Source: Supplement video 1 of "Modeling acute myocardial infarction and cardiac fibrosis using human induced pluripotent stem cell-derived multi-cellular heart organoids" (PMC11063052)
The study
The authors differentiate human induced pluripotent stem cells into two kinds of 3D organoid, cardiac organoids (COs, from their earlier protocol) and heart organoids (HOs, whose mesoderm is further cultured with BMP, VEGF, FGF and TGF-beta from day 8 to day 14 to induce several lineages). They compare the two, then use them to model heart disease.

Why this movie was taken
It is part of the basic description of the organoids, before any injury. It is a single-panel transmitted-light view of many untreated, unlabelled organoids in culture, with no fluorescent marker. Videos 1 and 2 are cited together for COs and HOs at about day 30 of differentiation; from the order this one is probably COs, but the caption does not say, so organoid type and exact day are unsure. Printed label 4X; scale bar 200 µm. No clock is printed and the frame interval is not given.

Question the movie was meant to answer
Do the organoids show any spontaneous activity at this stage, and if so, how many of them and in what pattern?

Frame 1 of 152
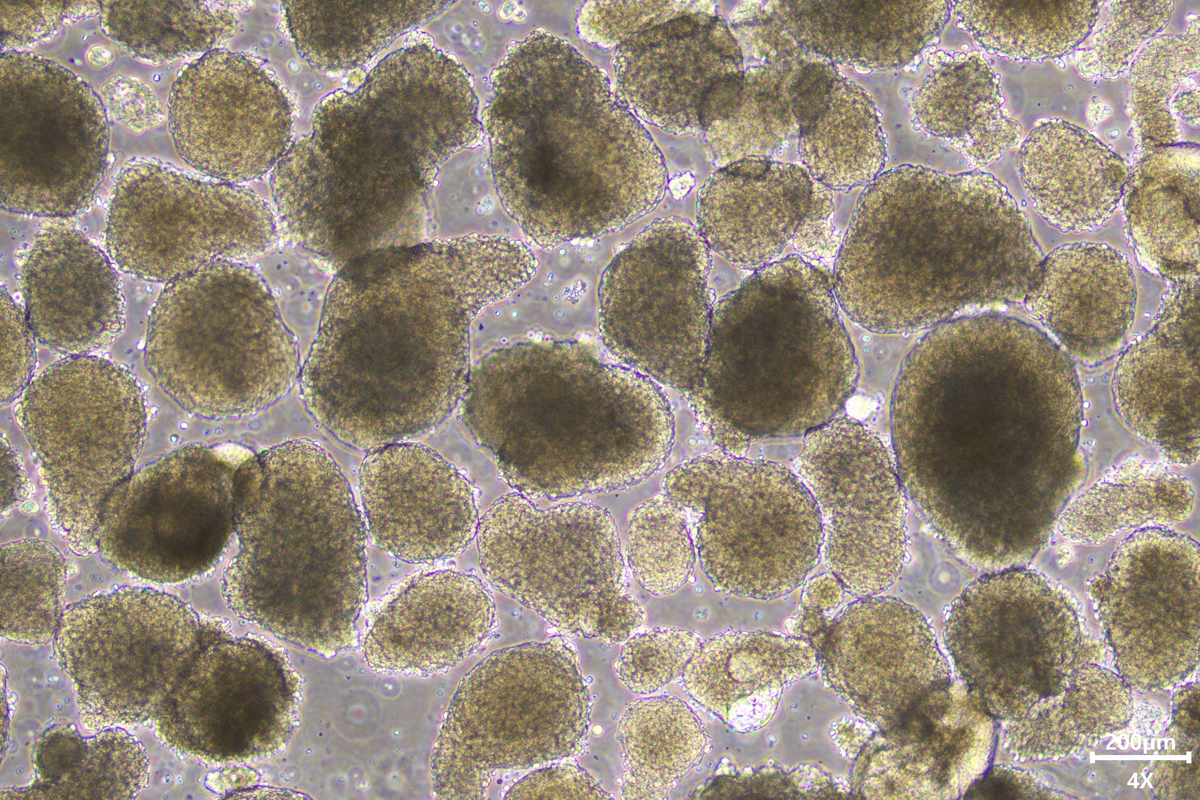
These are free-floating balls of heart tissue grown from human induced pluripotent stem cells, dozens of them crowded in one dish. In such organoids, known from other work, cardiomyocytes are the main working cells. Each fires spontaneously because its immature membrane drifts to threshold, helped by pacemaker current and calcium leaking from internal stores. The resulting calcium rise drives actin-myosin shortening, and gap junctions pass the impulse between neighbours, so a well-coupled organoid twitches as one unit while separate organoids keep their own rhythms. The movie asks how many do this without stimulation, and whether they beat together or independently.

A single frame cannot show beating, so the contractile state is still unknown. The tissue looks cohesive: most organoids have continuous, sharply bounded surfaces, and they range from under 200 µm to about 500 µm long. The largest are opaque in the middle, mainly because light crosses more tissue there; a poorly oxygenated, dying core is possible but cannot be judged from this. Several are lobed or pressed together, probably from partial fusion, which could couple them electrically or simply let one push another. A few contain pale, thin-walled regions, perhaps fluid-filled cavities, suggesting the tissue is not uniform between organoids.

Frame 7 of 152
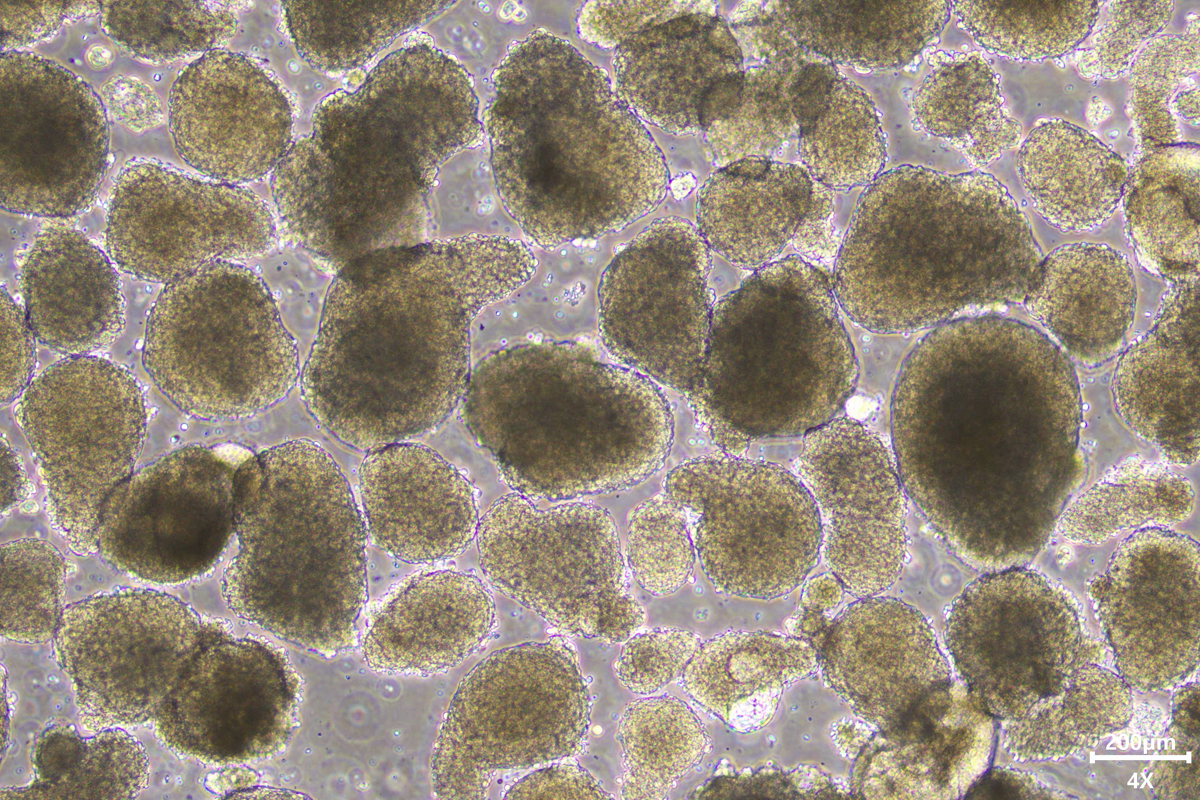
Several organoids are already beating, each on its own schedule, so spontaneous activity is present from the start. The largest is caught in mid-contraction: its broad top and narrow tip are displaced by about 3 to 4 µm, hold for some five frames, then begin to move back, and the round organoid at its tip eases back with it. The lobed organoid with a dark internal spot starts a twitch of its own, as does the round organoid beside the one with a side arm, and the dense oval organoid near it follows at about frame 4.

Onset within a frame or two, a short hold and a slower return is the shape expected of muscle: calcium is released quickly and cross-bridges pull, then pumps take longer to clear it. The outlines bulge as often as they shrink. Probably this is because soft tissue keeps its volume, so shortening in one direction pushes it out in another. Their different start times argue against a rhythm shared by the whole dish.

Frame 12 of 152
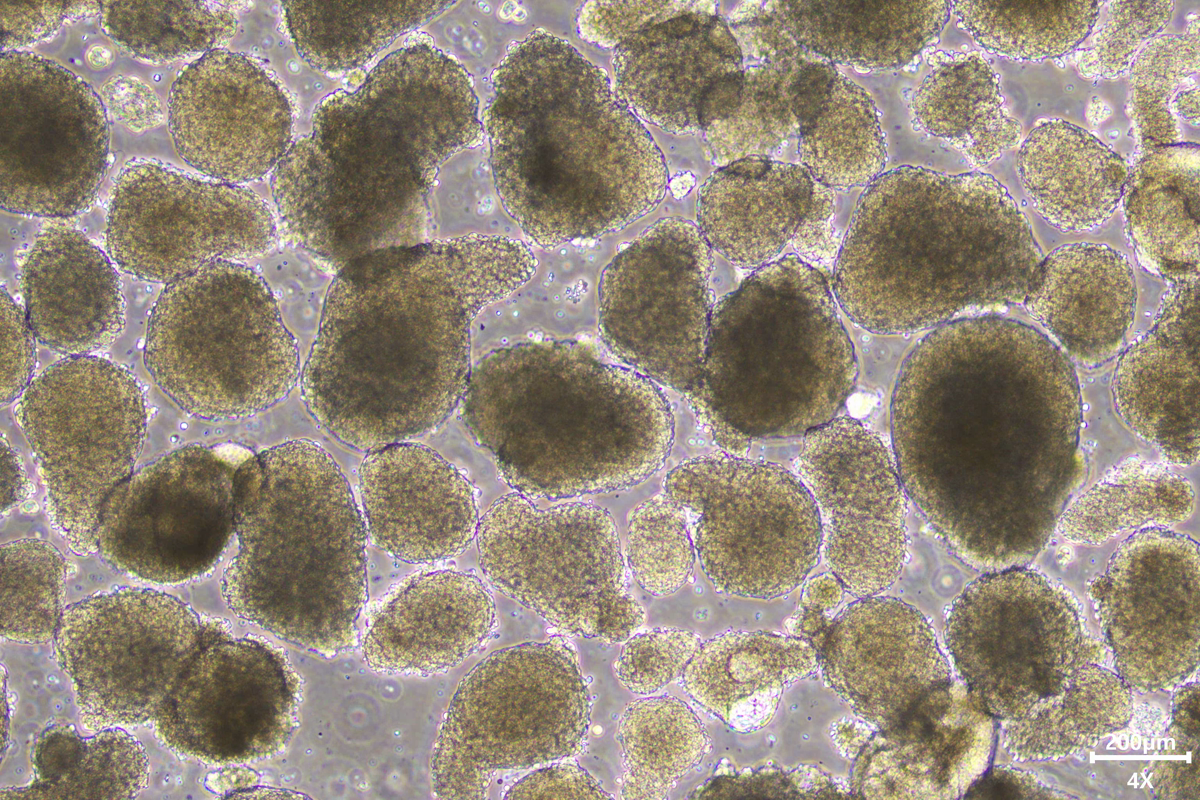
The dense organoid and its half-moon neighbour twitch together, which is the first sign of a beat shared across a contact. Both reach half of their displacement at frame 11, by about 3 µm overall, and the small bright body at the dense organoid's edge is carried some 6 µm, a frame later. That body is a useful passive marker: it shows that the dense organoid's surface really moves and that its shading is not just flicker. The organoid touching them from the other side also shifts slightly, probably pushed.

Simultaneous onset fits an impulse crossing gap junctions between the two, but one strong muscle tugging the other would look similar. In pairs of cardiac spheroids with no direct contact, mechanical coupling alone can synchronise beating (PMC8313529).

The overlapping pale-and-dense pair also beats as one between about frames 7 and 11. Meanwhile the spotted organoid relaxes, so different organoids are at opposite phases of their cycles.

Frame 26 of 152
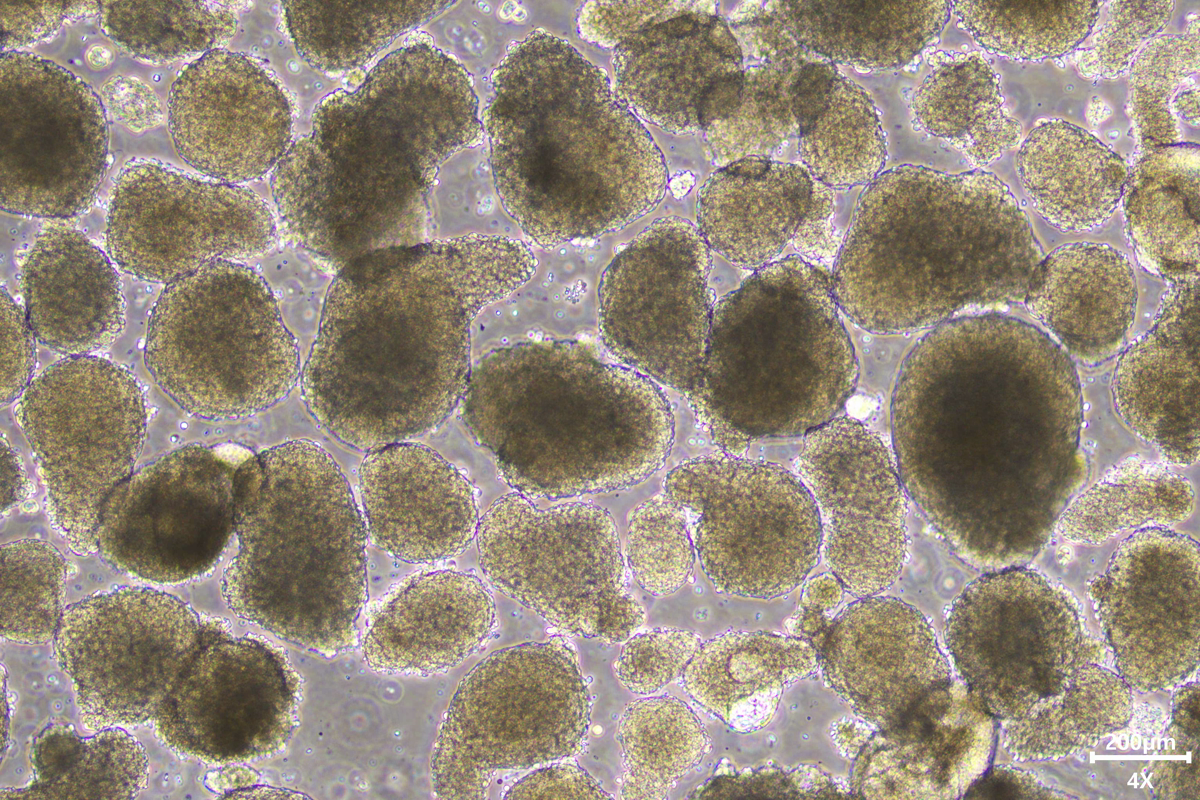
The dense organoid and half-moon organoid finish their shared beat. The dense one is half relaxed by frame 15 and the half-moon by about 17, and the bright body returns to its earlier place. Both then stay still for the rest of the interval, as resting muscle should while calcium is cleared and the membrane drifts back toward threshold. Their start was shared but their release differs, so each tissue probably handles calcium or stiffness in its own way.

The dense organoid cut off by the field edge takes its turn from about frame 19 to 27, with a peak near 24, and no visible partner beats with it.

At the very last frame the largest organoid, the pear-shaped organoid and the small round one at the pear's tip all jump by about 3 µm within the same frame. The jump is too quick for settling and marks the onset of a new contraction in that cluster, although one active organoid pushing the other two would also begin in step.

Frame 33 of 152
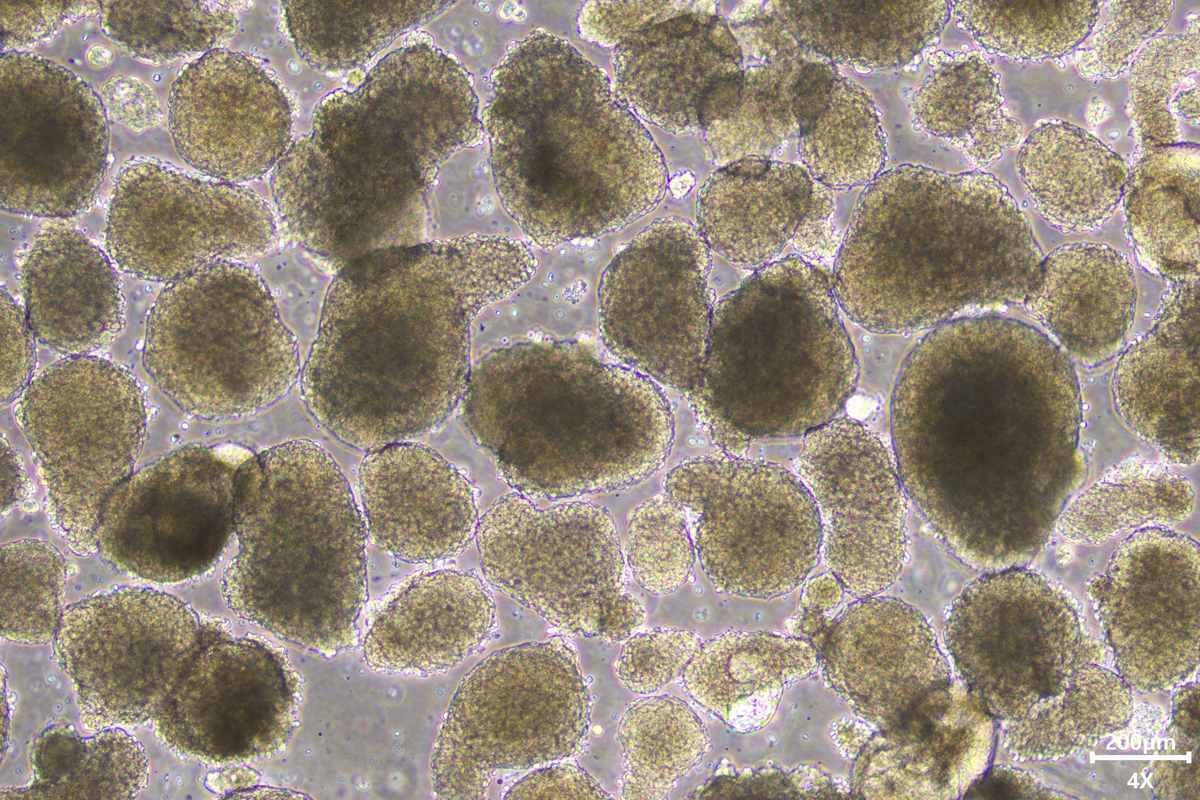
The largest organoid contracts and holds, its second beat in the movie. Its broad top bulges outward by 2 to 3 µm and its narrow tip swings sideways by about 4 µm, displacing the round organoid against it; by frames 33 to 34 it is relaxing again. The pear-shaped organoid changes shape over the same frames, its broad end bulging by about 2 µm, so it is probably contracting too and not only being shoved. The small round organoid at its tip mostly moves without deforming, which suits a passenger.

The trapezoid-shaped organoid starts a separate, sharp twitch at frame 28, two frames after the largest. The bean-shaped organoid beside the largest is displaced along its length and returns as that beat ends, so it may be only a buffer.

Far from them, a comma-shaped organoid moves at frame 30 and the round organoid it touches starts at about 33. The delay would suit an impulse crossing a weak junction.

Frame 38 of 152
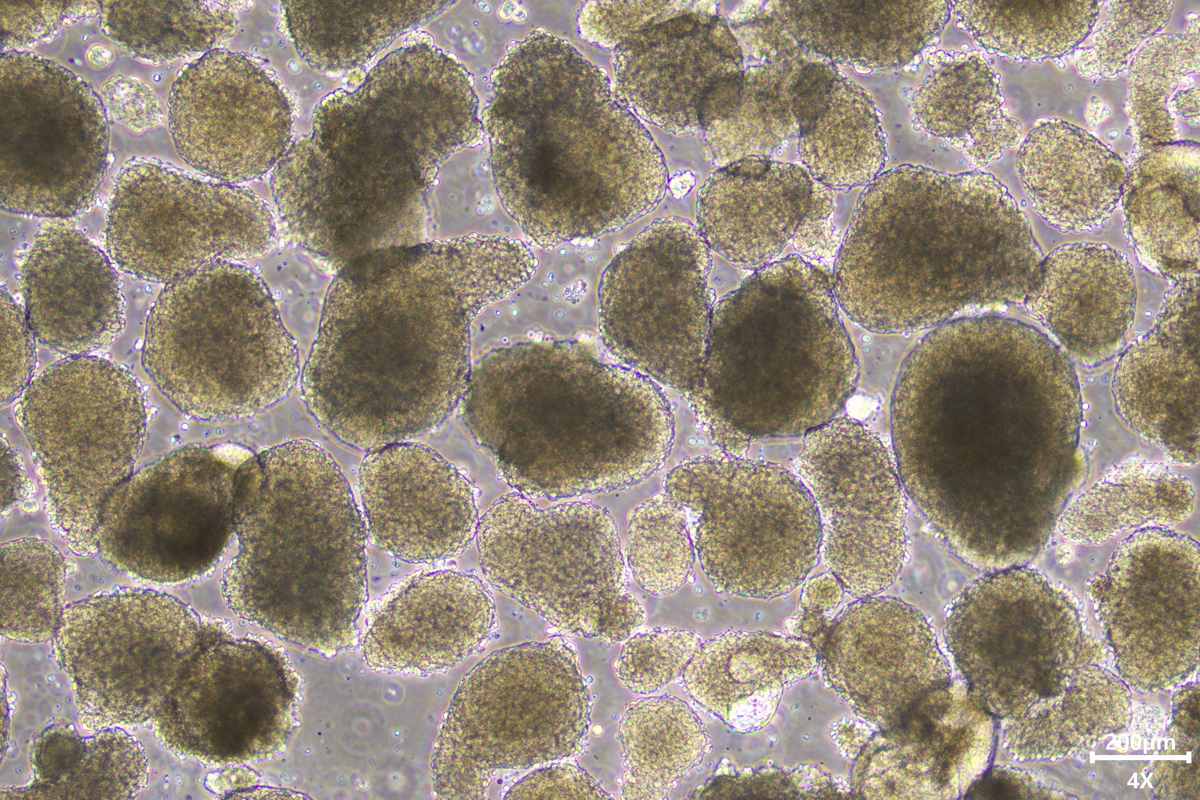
The round organoid at the narrow end of the largest one now beats on its own account, together with the paler organoid overlapping it. Both move from frame 35, and the pale partner is squeezed by several per cent in projected area. In the earlier beat this round organoid moved when the largest did; here the largest stays almost at rest, so the muscle must lie in the round-and-pale pair. Touching the largest organoid does not make it fire.

The pale-and-dense overlapping pair contracts again from about frame 36, roughly 29 frames after its first beat, which begins to look like a regular rhythm.

The round organoid beside the comma-shaped one is at full displacement by frame 35, about 5 µm, and holds it. At frame 37 the organoid cut off by the field edge beyond the small round one gives one of the largest twitches so far. Four sites are thus active at nearly the same time, but with different onsets.

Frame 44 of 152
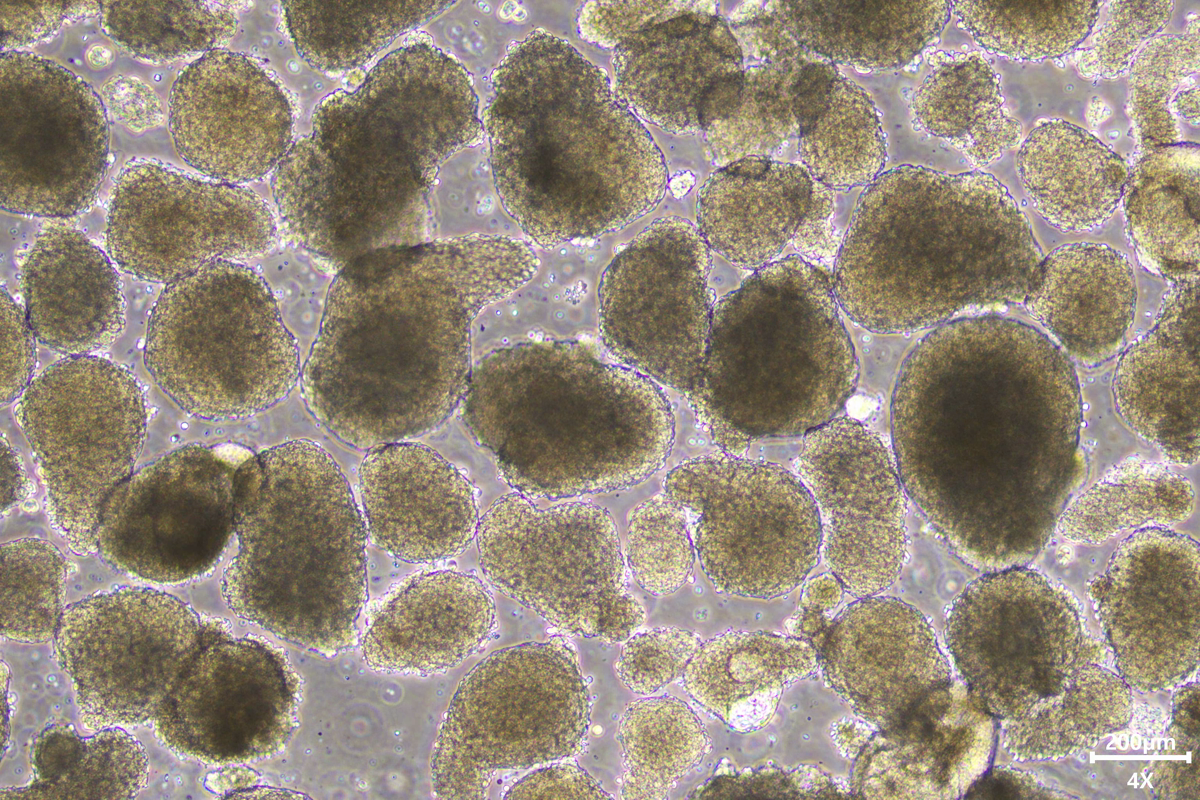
Several organoids relax. The round organoid at the largest one's narrow end and its pale partner are half recovered by about frame 41, and the overlapping pale-and-dense pair and the round organoid beside the comma-shaped one are settling by about 40. The edge organoid beyond the small round one holds longer, from 38 to about 43, before it gives way. Relaxation is slower than onset in each, as expected if calcium removal and cross-bridge release set the pace.

At frame 44 the organoid with the side arm begins to beat. Its arm tip moves outward by several micrometres in a single step, and the body changes shape with it. Muscle shortening in the body or at the junction could squeeze tissue out along the free arm. The bilobed organoid overlapping it shifts slightly in the same frame, which could be a weak shared beat or simply drag at the contact. The largest organoid holds still, so the round pair's beat has not spread to it.

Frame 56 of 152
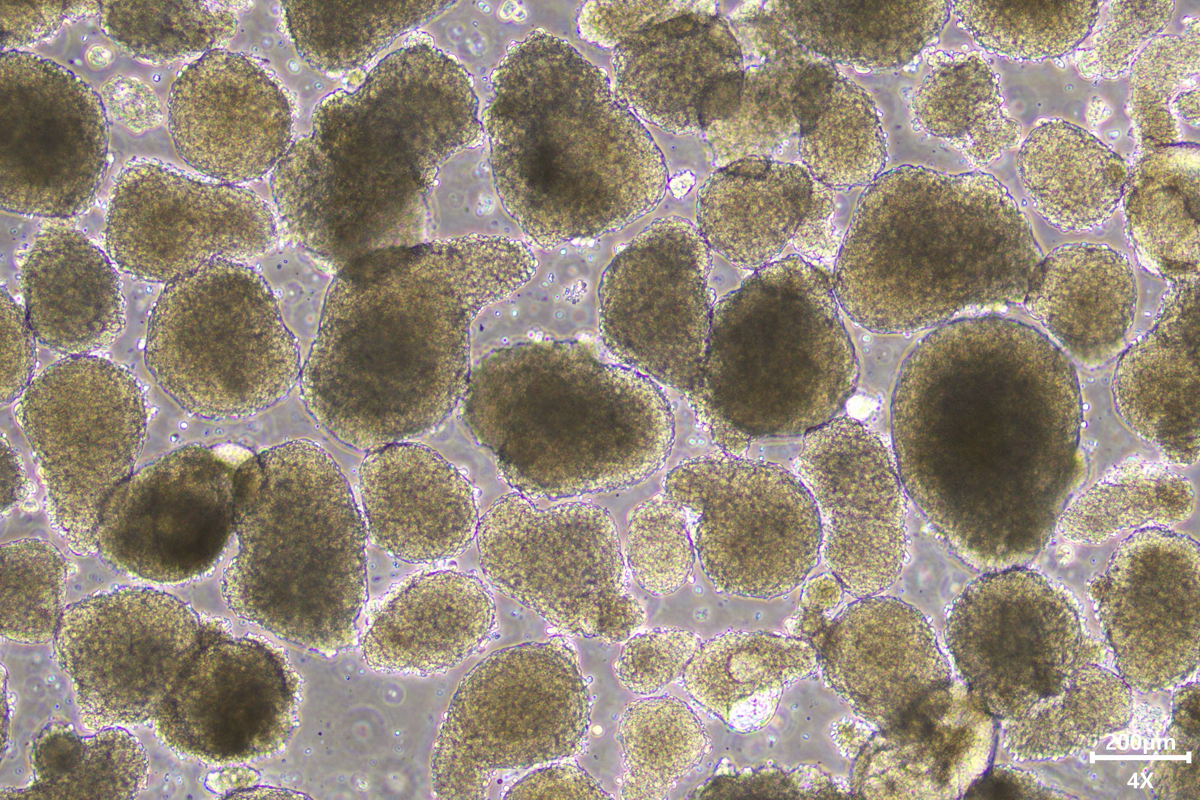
The side-arm organoid completes its beat. The arm tip, out by about 5 µm at frame 45, is half returned by 49, while the body peaks near 48 and relaxes more slowly, half recovered by about 55. This lag suggests that the thick body holds its tension longer than the thin arm, or that separate muscle patches inside one organoid relax at different rates. The bilobed organoid overlapping it moves by only 1 to 2 µm, so it is probably dragged.

A small pale organoid on the far side beats alone at about 47 to 51. The dense organoid cut off by the field edge then begins its second twitch at 53 to 54, about 34 frames after its first, so its firing is rhythmic enough to recur.

At the end the comma-shaped organoid and the small round one at the pear's tip are starting to move. The largest and the dense organoids stay at rest throughout, so rest periods differ widely across the dish.

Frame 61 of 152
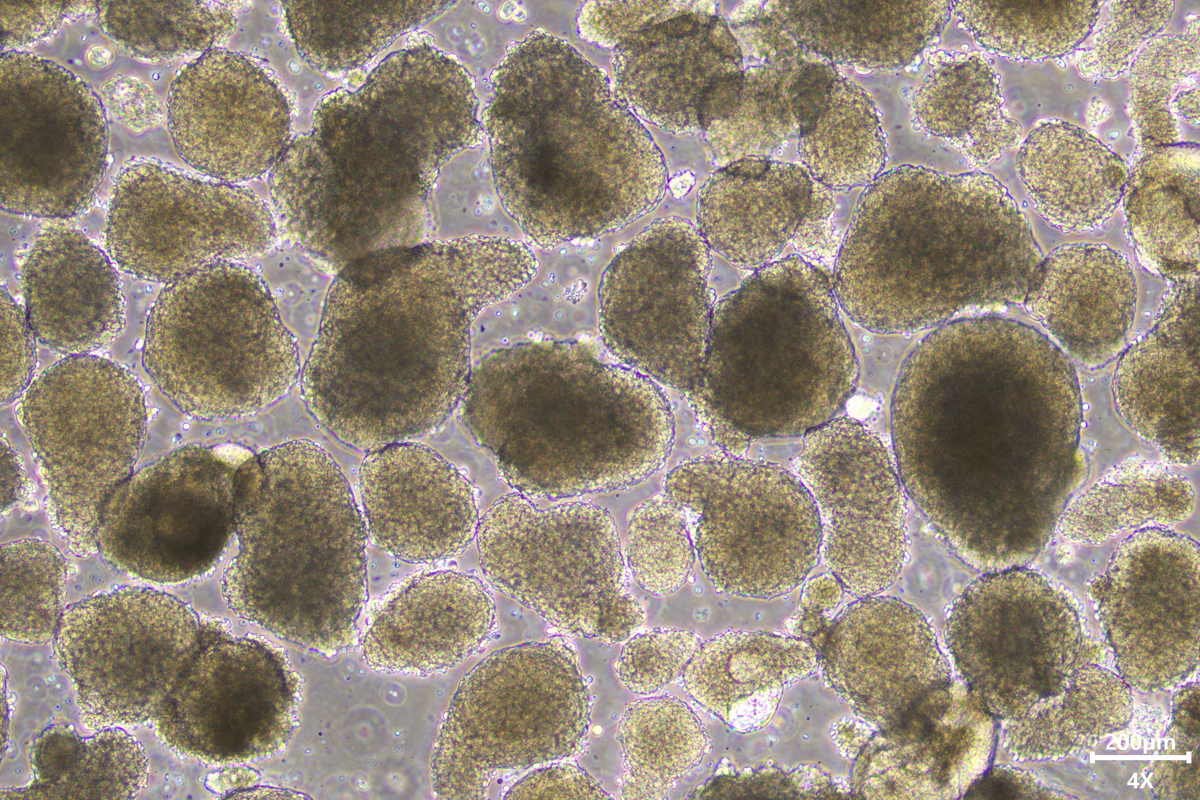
Many organoids contract within these few frames, but not in one beat. The small round organoid at the pear's tip twitches from about 56, while the pear-shaped and largest organoids stay at rest. In the previous beat of that cluster it had moved with them, so it also has its own contracting muscle and contact does not oblige the others to follow.

The comma-shaped organoid leads the round one it touches: the first moves at about frame 55, the second jumps at 59 by about 4 µm. The same order, with a lag of three to four frames, was seen one beat earlier. A repeated lag fits an impulse delayed at a poor junction, or a stretch from the leader triggering the follower.

The bilobed organoid starts its strongest beat at frame 60, shifting the round organoid beside it at once, and the dense organoid at the field edge is at its peak. Their onsets are spread over several frames, as expected of many separate pacemakers and not one shared clock.

